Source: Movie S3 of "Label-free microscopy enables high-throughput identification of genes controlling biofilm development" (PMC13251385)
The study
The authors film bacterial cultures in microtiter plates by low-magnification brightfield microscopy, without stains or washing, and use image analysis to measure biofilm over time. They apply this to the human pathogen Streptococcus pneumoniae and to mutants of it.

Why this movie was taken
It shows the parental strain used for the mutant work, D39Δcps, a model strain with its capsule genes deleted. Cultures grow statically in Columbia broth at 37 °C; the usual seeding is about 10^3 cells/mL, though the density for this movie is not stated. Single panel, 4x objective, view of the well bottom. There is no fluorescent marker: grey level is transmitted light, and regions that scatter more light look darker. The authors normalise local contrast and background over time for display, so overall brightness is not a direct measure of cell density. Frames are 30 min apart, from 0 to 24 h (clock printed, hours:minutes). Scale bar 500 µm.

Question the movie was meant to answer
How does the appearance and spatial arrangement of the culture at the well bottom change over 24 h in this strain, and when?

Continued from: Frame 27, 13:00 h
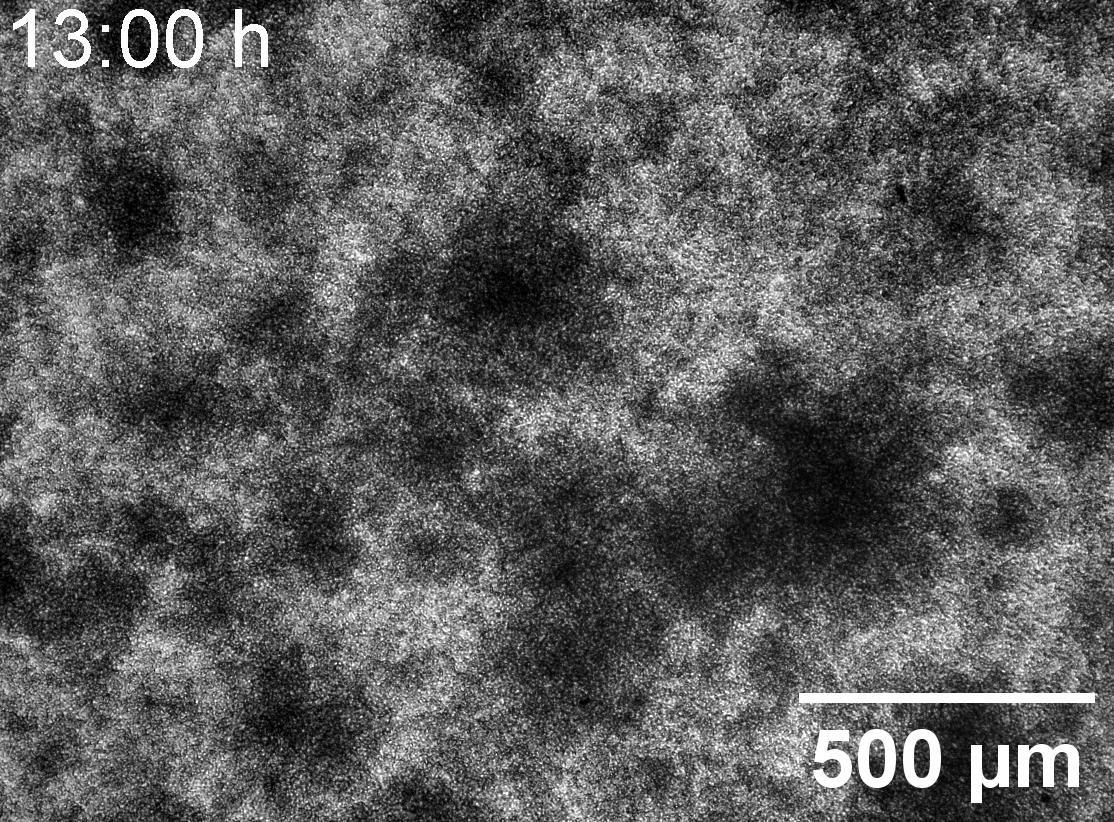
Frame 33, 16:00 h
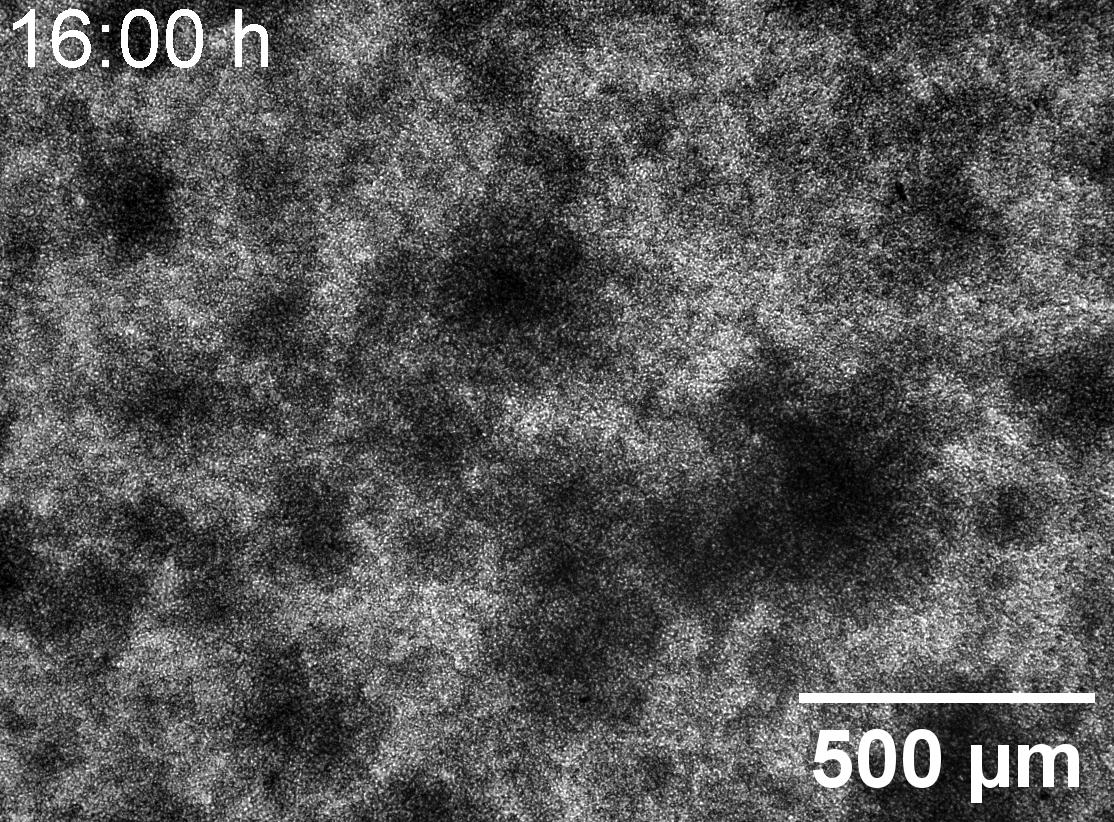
The pneumococcal community is holding its plateau: for three hours neither growth nor breakdown visibly reshapes it. The large aggregate right of centre, the one above centre and the compact one toward the upper left keep their positions and nearly their widths, and no patch clears. Much of the fine grain at 13:00 is still there at 16:00, in thin ground and dense cores alike, so most cells near the imaged surface have probably stayed where they were. Cells have probably entered stationary phase, with acid and sugar shortage holding net division near zero, though slow division balanced by lysis would look the same.

The thin ground dims by only a few per cent, mostly before 13:30, and weaker aggregates such as the one below the compact upper-left cluster keep about the same contrast with their surroundings. A last few cells may be filling the thin areas, but display normalisation could account for a change this small.

In other work, stationary pneumococci often autolyse through LytA [PMC12029793], and lysed cells scatter less light. The persistent dark cores argue against wholesale lysis here, but partial lysis supplying extracellular DNA remains possible and would not be resolved.

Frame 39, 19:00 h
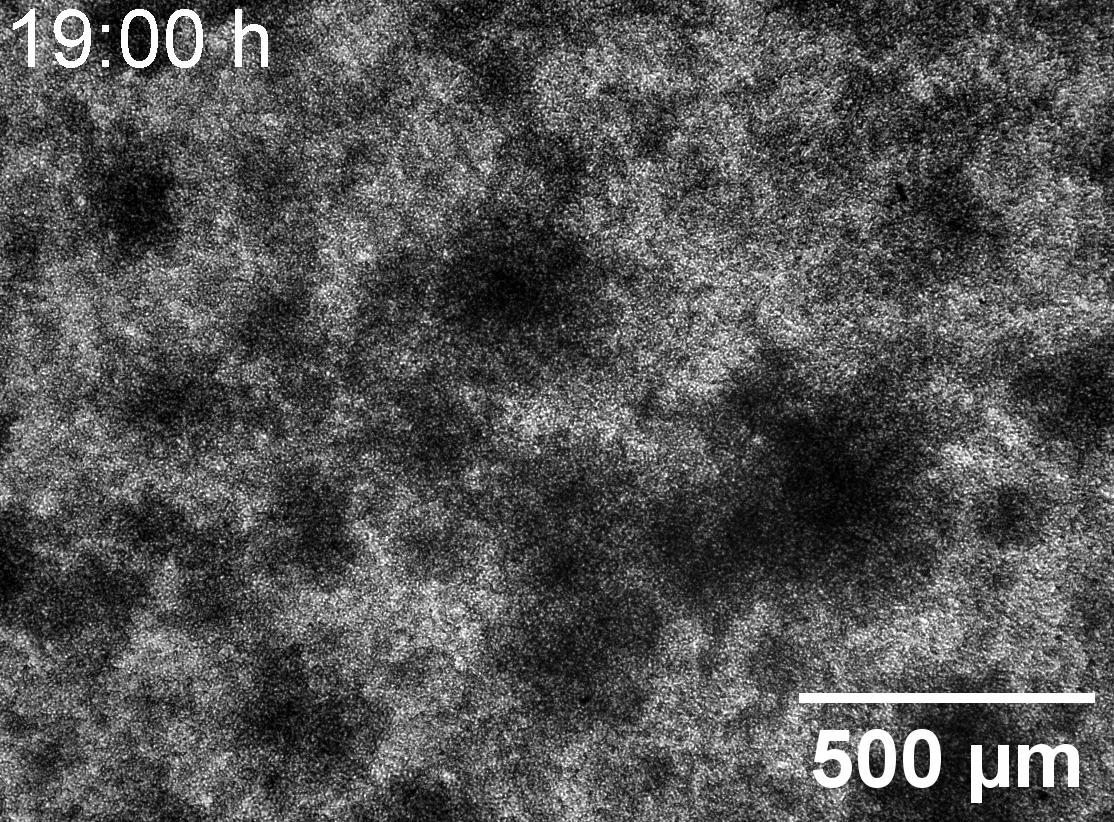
The pneumococcal community stays in stationary phase, with no visible change in its architecture from 16:00 to 19:00. The founder aggregates and the lighter, thinner ground between them keep their positions and outlines, even in finer details such as the pale strip between the aggregate above centre and the large one right of centre. Most of the fine grain also persists over these three hours, and the weaker aggregates stay as distinct as before.

Such fine stability means that few cells are being moved, added or lost in bulk, so the layer is probably held by cell contacts and perhaps matrix, although an undisturbed well would also leave loose sediment in place. With no broad clearing, mass autolysis is still not evident. Constant structure does not show that the cells are alive, however: acid or peroxide could have killed many without dissolving their walls.

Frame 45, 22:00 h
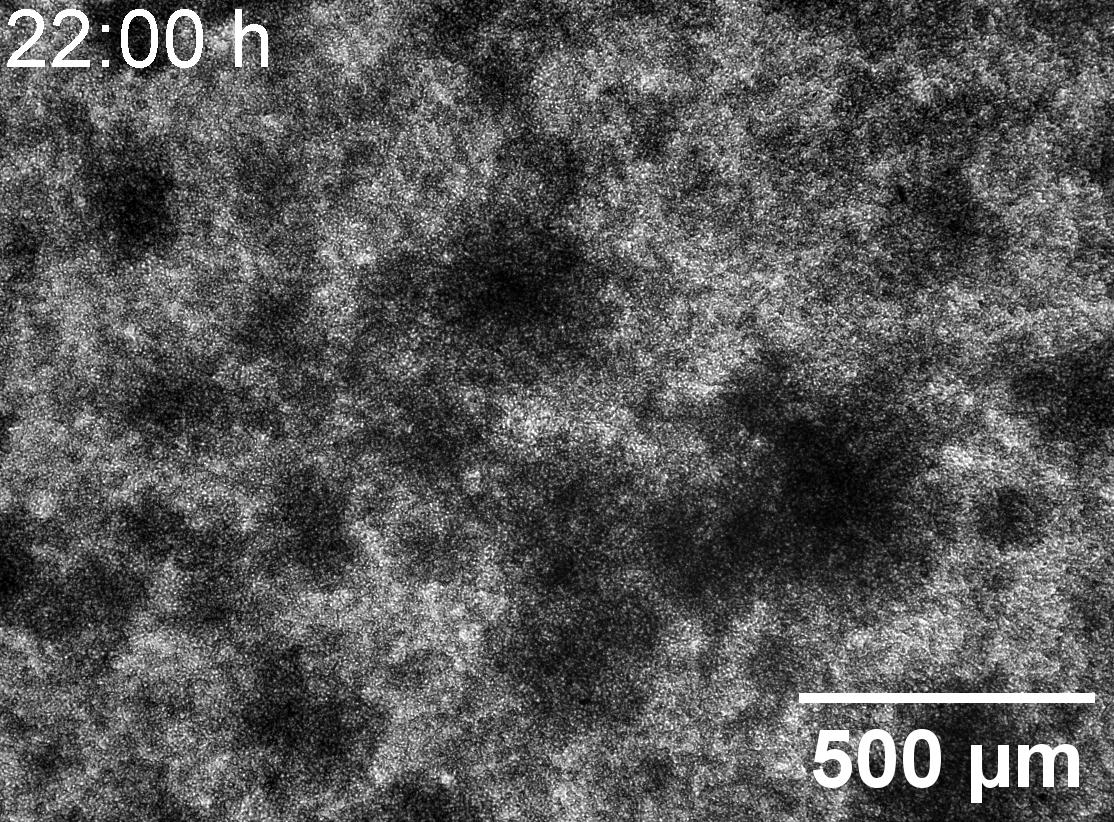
The pneumococcal community remains arrested in stationary phase, with no visible growth, dispersal or collapse between 19:00 and 22:00. The large aggregate right of centre and the small one beside it keep their positions and nearly their widths, and the paler, thinner ground around them stays open. That ground does not darken over the interval; its brightness only wavers from frame to frame, so no added cells are evident.

The plateau has now lasted about nine hours, roughly as long as the culture took to go from invisible cells to a confluent layer. Even slow net growth or lysis should have accumulated over that time, so the two are probably both very low or closely balanced. Exhausted sugar and accumulated acid remain the likely brakes on growth. Why the cells do not visibly lyse is less clear. In other work, pneumococcal wall-lysing activity is best at about pH 6 to 8 and autolysis is inhibited without oxygen [PMC12029793], so an acid, oxygen-poor layer could restrain LytA. Acid near pH 6 can also trigger LytA-dependent lysis [PMC6010298], however, so acidity alone predicts neither outcome without a pH measurement. Intact, light-scattering cells may persist whether or not they are still viable.

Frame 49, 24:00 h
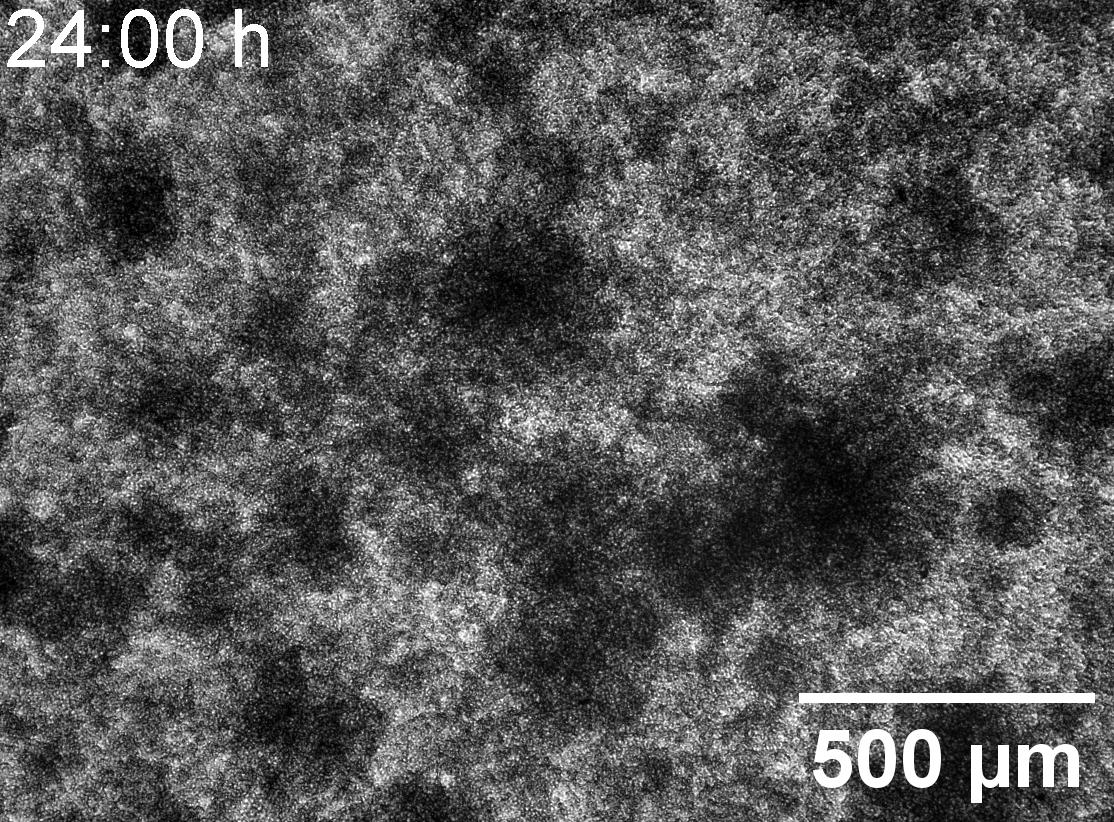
The pneumococcal community ends the day still arrested, with no visible growth, dispersal or collapse from 22:00 to 24:00. The large aggregate right of centre, its small neighbour and the paler ground between them keep their positions and outlines. Small differences in grain are no larger than display normalisation or a slight change in broth clarity could produce.

The final pattern was therefore largely set in the first ten hours: chains seeded microcolonies by about 5 h, these merged with newer growth and probably settled cells, and the layer became confluent near 10 h. The dense cores still mark early founders, so the later shortage of sugar and build-up of acid probably froze an existing layout without reorganising it. No late lytic or dispersal phase appears by 24 h, but this movie cannot show whether the cells are alive, how much lysis is hidden, or how firmly matrix holds the layer.

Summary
Capsule-free pneumococci build this community from chains: cells divide, stay joined, fold on the surface and stack into aggregates. No cells are recognisable at 0 h. Between about 1:30 and 2:30 the first threads land on the bottom, some too long to have grown from single cells in that time, so founders probably arrived as chains. They darken and kink in place, and by 5:00 the densest are compact microcolonies. Long broth-grown chains keep settling around 5:00 to 5:30; one can be followed as it zigzags and becomes a tuft by 8:00. From 5:30 to 8:00 most of the measured aggregates block about twice as much light every 40 to 45 minutes. They widen and merge without moving, while the gaps between them fill faster than that from 8:00 to 9:00, probably because settling adds to division. By 10:00 the layer is confluent but uneven, with founder aggregates as dark cores. From 10:00 to 13:00 even its fine grain becomes fixed, and the architecture then holds to 24:00. Sugar shortage and lactic acid probably stop net growth, while cell contacts and perhaps extracellular DNA hold the layout; none of these was measured. No dispersal or broad clearing appears.

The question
The movie answers clearly for visible arrangement. Isolated chains on bare ground (2:30 to 3:30) become scattered microcolonies (5:00), then merging aggregates in a near-continuous mesh (8:00 to 9:00), then a confluent layer (10:00). The sharpest change falls between 8:30 and 10:00; the pattern is nearly fixed from 13:00 to 24:00.

It answers only partly what that layer is. Biomass, thickness, matrix and viability cannot be read, because local contrast is normalised and turbid broth lies above the bottom. Nor does the movie by itself separate attached biofilm from undisturbed sediment. It is one field of one strain, so it cannot show what capsule loss contributes.

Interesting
1. Early founders predict the late layout. Most major aggregates at 9:00 lie where clusters or threads existed at 5:00, and their cores persist at 24:00. Final patchiness may be set by the first few chains. In the study's companion movie of the Δ*cbpA* mutant, the 10:00 pattern is much less well kept to 24:00, so this choline-binding protein may help hold founders in place; each strain is one field, so I am confident of the positions here, less of clonality or of that cause. Mix two differently labelled strains and map sectors; vary seeding density; wash wells before imaging.

2. Chains kink in place before becoming compact. Incomplete septal separation plus surface drag may turn linear growth into three-dimensional clusters. In the companion Δ*lytB* movie, where daughter cells should separate poorly, large discrete clumps form and bare ground remains at 24:00, which suggests that LytB-dependent separation supplies the cells that fill the gaps here. I am fairly sure of the kinking, unsure of its cause. Film at high magnification and compare strains that chain more or less.

3. No broad clearing occurs in about 14 h after confluence, although stationary pneumococci often autolyse. Low pH or lack of oxygen may restrain LytA [PMC12029793], yet acid can also trigger LytA-dependent lysis [PMC6010298], or dead cells may stay intact. I am confident that no large-scale clearing is visible, unsure why. Measure pH, oxygen, live/dead staining, extracellular DNA and viable counts; compare buffered broth and a *lytA* mutant.

